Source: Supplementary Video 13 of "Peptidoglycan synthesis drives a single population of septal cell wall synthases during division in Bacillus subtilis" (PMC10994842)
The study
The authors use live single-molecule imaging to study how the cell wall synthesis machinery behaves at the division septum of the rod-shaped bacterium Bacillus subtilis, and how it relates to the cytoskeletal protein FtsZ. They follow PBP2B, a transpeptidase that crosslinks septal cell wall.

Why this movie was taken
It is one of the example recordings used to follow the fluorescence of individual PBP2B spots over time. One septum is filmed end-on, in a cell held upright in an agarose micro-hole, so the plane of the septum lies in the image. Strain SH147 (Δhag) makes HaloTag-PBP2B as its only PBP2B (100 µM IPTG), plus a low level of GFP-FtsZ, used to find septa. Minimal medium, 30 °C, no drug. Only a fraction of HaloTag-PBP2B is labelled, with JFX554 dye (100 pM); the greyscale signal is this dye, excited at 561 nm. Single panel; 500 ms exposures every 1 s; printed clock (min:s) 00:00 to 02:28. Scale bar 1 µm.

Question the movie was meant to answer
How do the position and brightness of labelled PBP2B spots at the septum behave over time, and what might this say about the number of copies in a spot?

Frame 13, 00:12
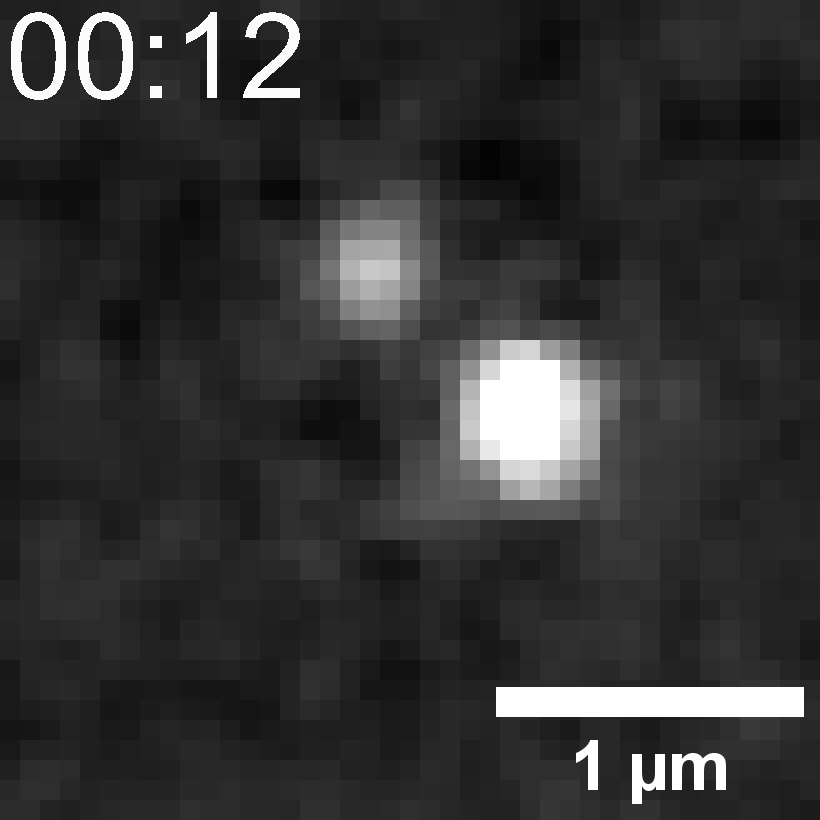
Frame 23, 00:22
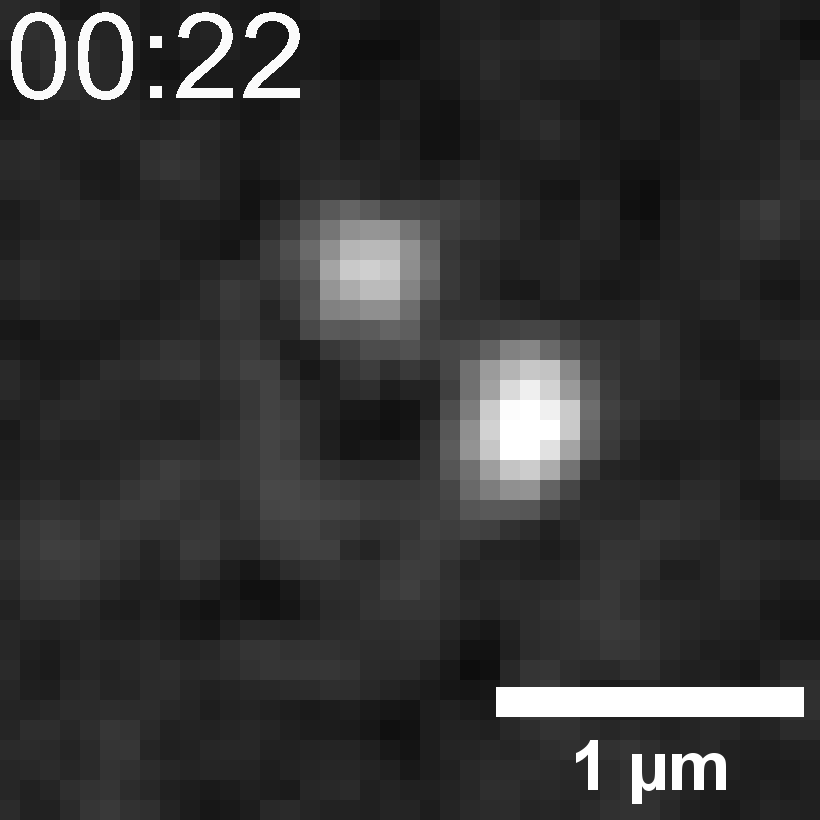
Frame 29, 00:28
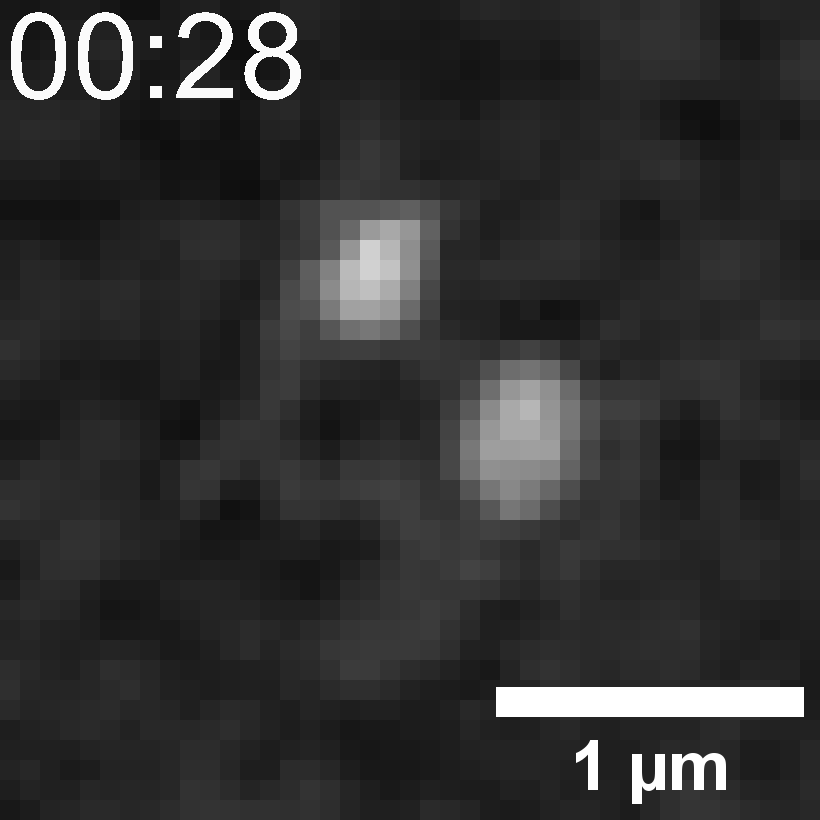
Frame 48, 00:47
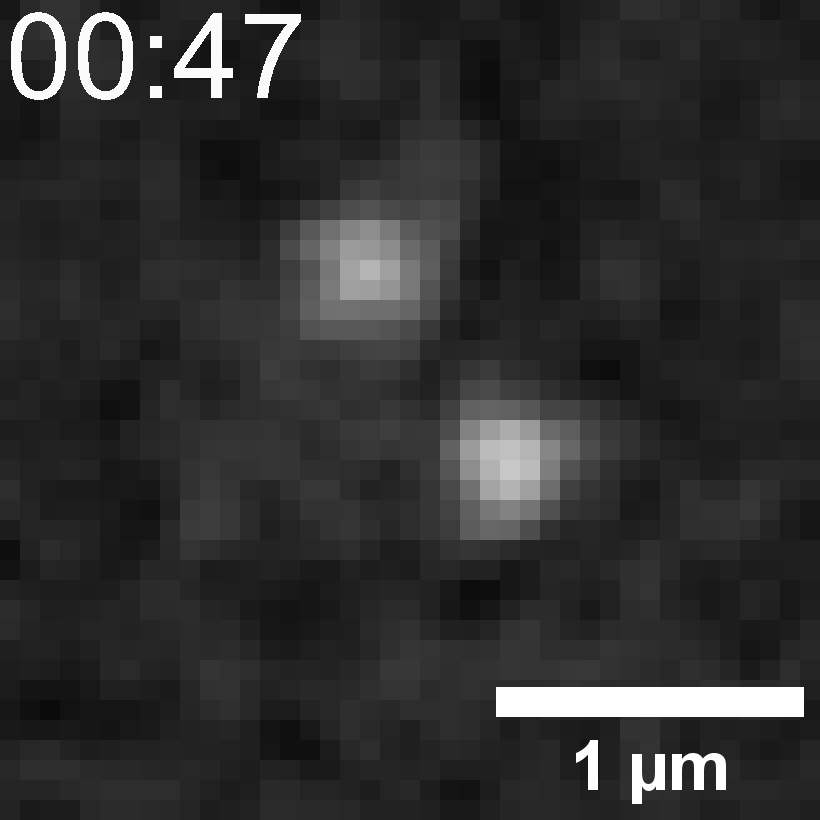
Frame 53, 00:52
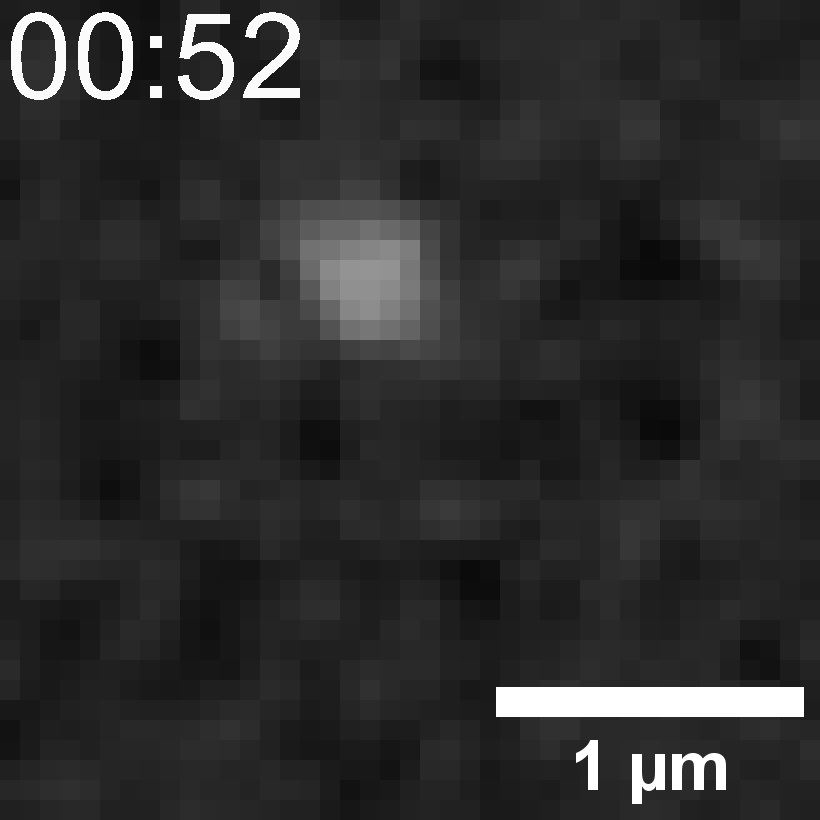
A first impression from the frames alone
One slowly moving PBP2B complex appears to lose its label in two steps without changing pace. Seen: from 00:12 the middle spot is about two to two and a half times as bright as the fixed spot. It falls to about the fixed spot's level at 00:27-00:28 and to background at 00:51-00:52. It advances about 190 nm along the ring at about 4.5 to 5 nm/s, at a similar pace before and after the first drop, while the fixed spot stays put. Inference: at least two labelled PBP2B copies travelled in one complex and one went dark on the way. With sparse labelling, two labelled copies at one site would hint at a larger true number. The textbook picture of one FtsW-PBP2B pair per moving unit does not require this.

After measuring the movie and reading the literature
Moving enzyme spot loses its label in steps
In one septum, a slowly moving spot of a bacterial cell-wall enzyme held about two labels, lost one and then the other, and kept the same average pace after the first loss; the source paper already plots this very spot.

First, what could not be tested: two-colour labelling and raw, unclipped data over many septa are not available, so physical binding of the two copies is not shown. The claim concerns 1 spot in 1 septum.

PBP2B crosslinks new wall at the division septum, and it matters whether a moving synthesis unit holds one copy or several. Here a spot brightens at 00:12, creeps along the ring and goes dark in two stages.

The two stages are real. With clipped pixels treated as lower bounds, the spot is near twice the fixed neighbour late in its bright phase (1.9), equal to it afterwards (0.99) and absent by frame 53. The same step test on the fixed spot finds none. The first seconds are brighter than two units, so a brief third label is possible.

The average pace is the same: 4.6±0.5 nm/s before and 5.0±0.4 after. It is not even, however: short windows range from 0.1±2.3 to 7.1±0.9 nm/s, and the ten seconds after the drop are slower (2.2±1.4). A brief pause is therefore not excluded.

If two separated equal emitters were present, the centroid would jump when one was lost. The jump is 3.7±7.7 nm. Simulated pairs 80 or 140 nm apart gave jumps of 38 and 68 nm with the same fit. The pair was thus closer than about 40 nm along the path, or about 60-70 nm if only nearby frames are used. Two copies travelling together is the best reading. Chance overlap remains the main rival, because the paper itself shows tracks crossing with bright overlaps.

Clean one-label changes occur in 3 of 4 other movies. Average pace is unchanged in 2 of 4 events including this one; Video 2 reverses and Video 12 speeds up from 1.6 to 6.6 nm/s. These are selected examples and do not give a rule.

The source paper reports this. Fig. 4d and Extended Data Fig. 9a plot this very track. The text concludes that several PBP2B copies move in a larger complex and that most drops and jumps do not match a speed change, while leaving open an association. FtsW behaves similarly.

One unmentioned detail is that the lower spot vanishes as the moving spot brightens and the combined signal nearly returns after a one-frame dip. Direct transfer would explain it, but only 1 of 2 jumps shows a lost neighbour, another spot is lost at about the same time, and chance timing is about 28%. I give it one in five.

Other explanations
1. Two independent molecules overlapping by chance, perhaps in neighbouring lanes (about 15%). For: the paper shows tracks crossing and giving bright overlaps (Extended Data Fig. 3), the limit on separation is 40-70 nm, and co-travel lasts only 15 s. Against: no second track is seen entering slowly or leaving. Inference: a given pair lies within ±38 nm about 3% of the time on a ring of about 2.6 µm. Spot elongation does not help, since the single-label phase is elongated too. 2. Two fixed emitters with changing weights: rejected, steady line better than position step by about 74 BIC units. 3. One dye with two brightness states (about 5%): not excluded by one trace. 4. One copy leaving rather than going dark: equally compatible; does not change the two-copy reading. 5. Three labels in the first seconds: possible, not established. 6. Lamp, focus or display change: rejected by the fixed spot.

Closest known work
Nearest: PMC10994842 (source, opened): same track, same two-copy reading, same general statement about speed. What is left as new is only a bound on the position jump in this one spot, which is a check and not a new result. PMC11208587 (B. subtilis elongasome, opened, searched passages): models several synthesis complexes on one MreB filament; different machine, no intensity steps in the passages read. PMC10994846 (S. aureus septal synthases, opened, searched passages) and PMC6386697 (S. pneumoniae PBP2x:FtsW, opened, searched passages): septal synthase movement; no copy-number passage matched. PMC10390529 (E. coli FtsWI; abstract opening only).

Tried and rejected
Fixed emitters with switching weights. Free two-emitter fits for frames 13-27: unstable, small gains. Aperture sums understate the clipped phase. First Video 12 tracking wandered and was replaced by a two-spot fit. Motion in frames 1-11 is unclear: about 2.8 nm/s with scatter among crowded spots. Earlier statement that equal pace was supported elsewhere is narrowed: 2 of 4 events. Direct-transfer probability lowered from 0.35 to 0.2.

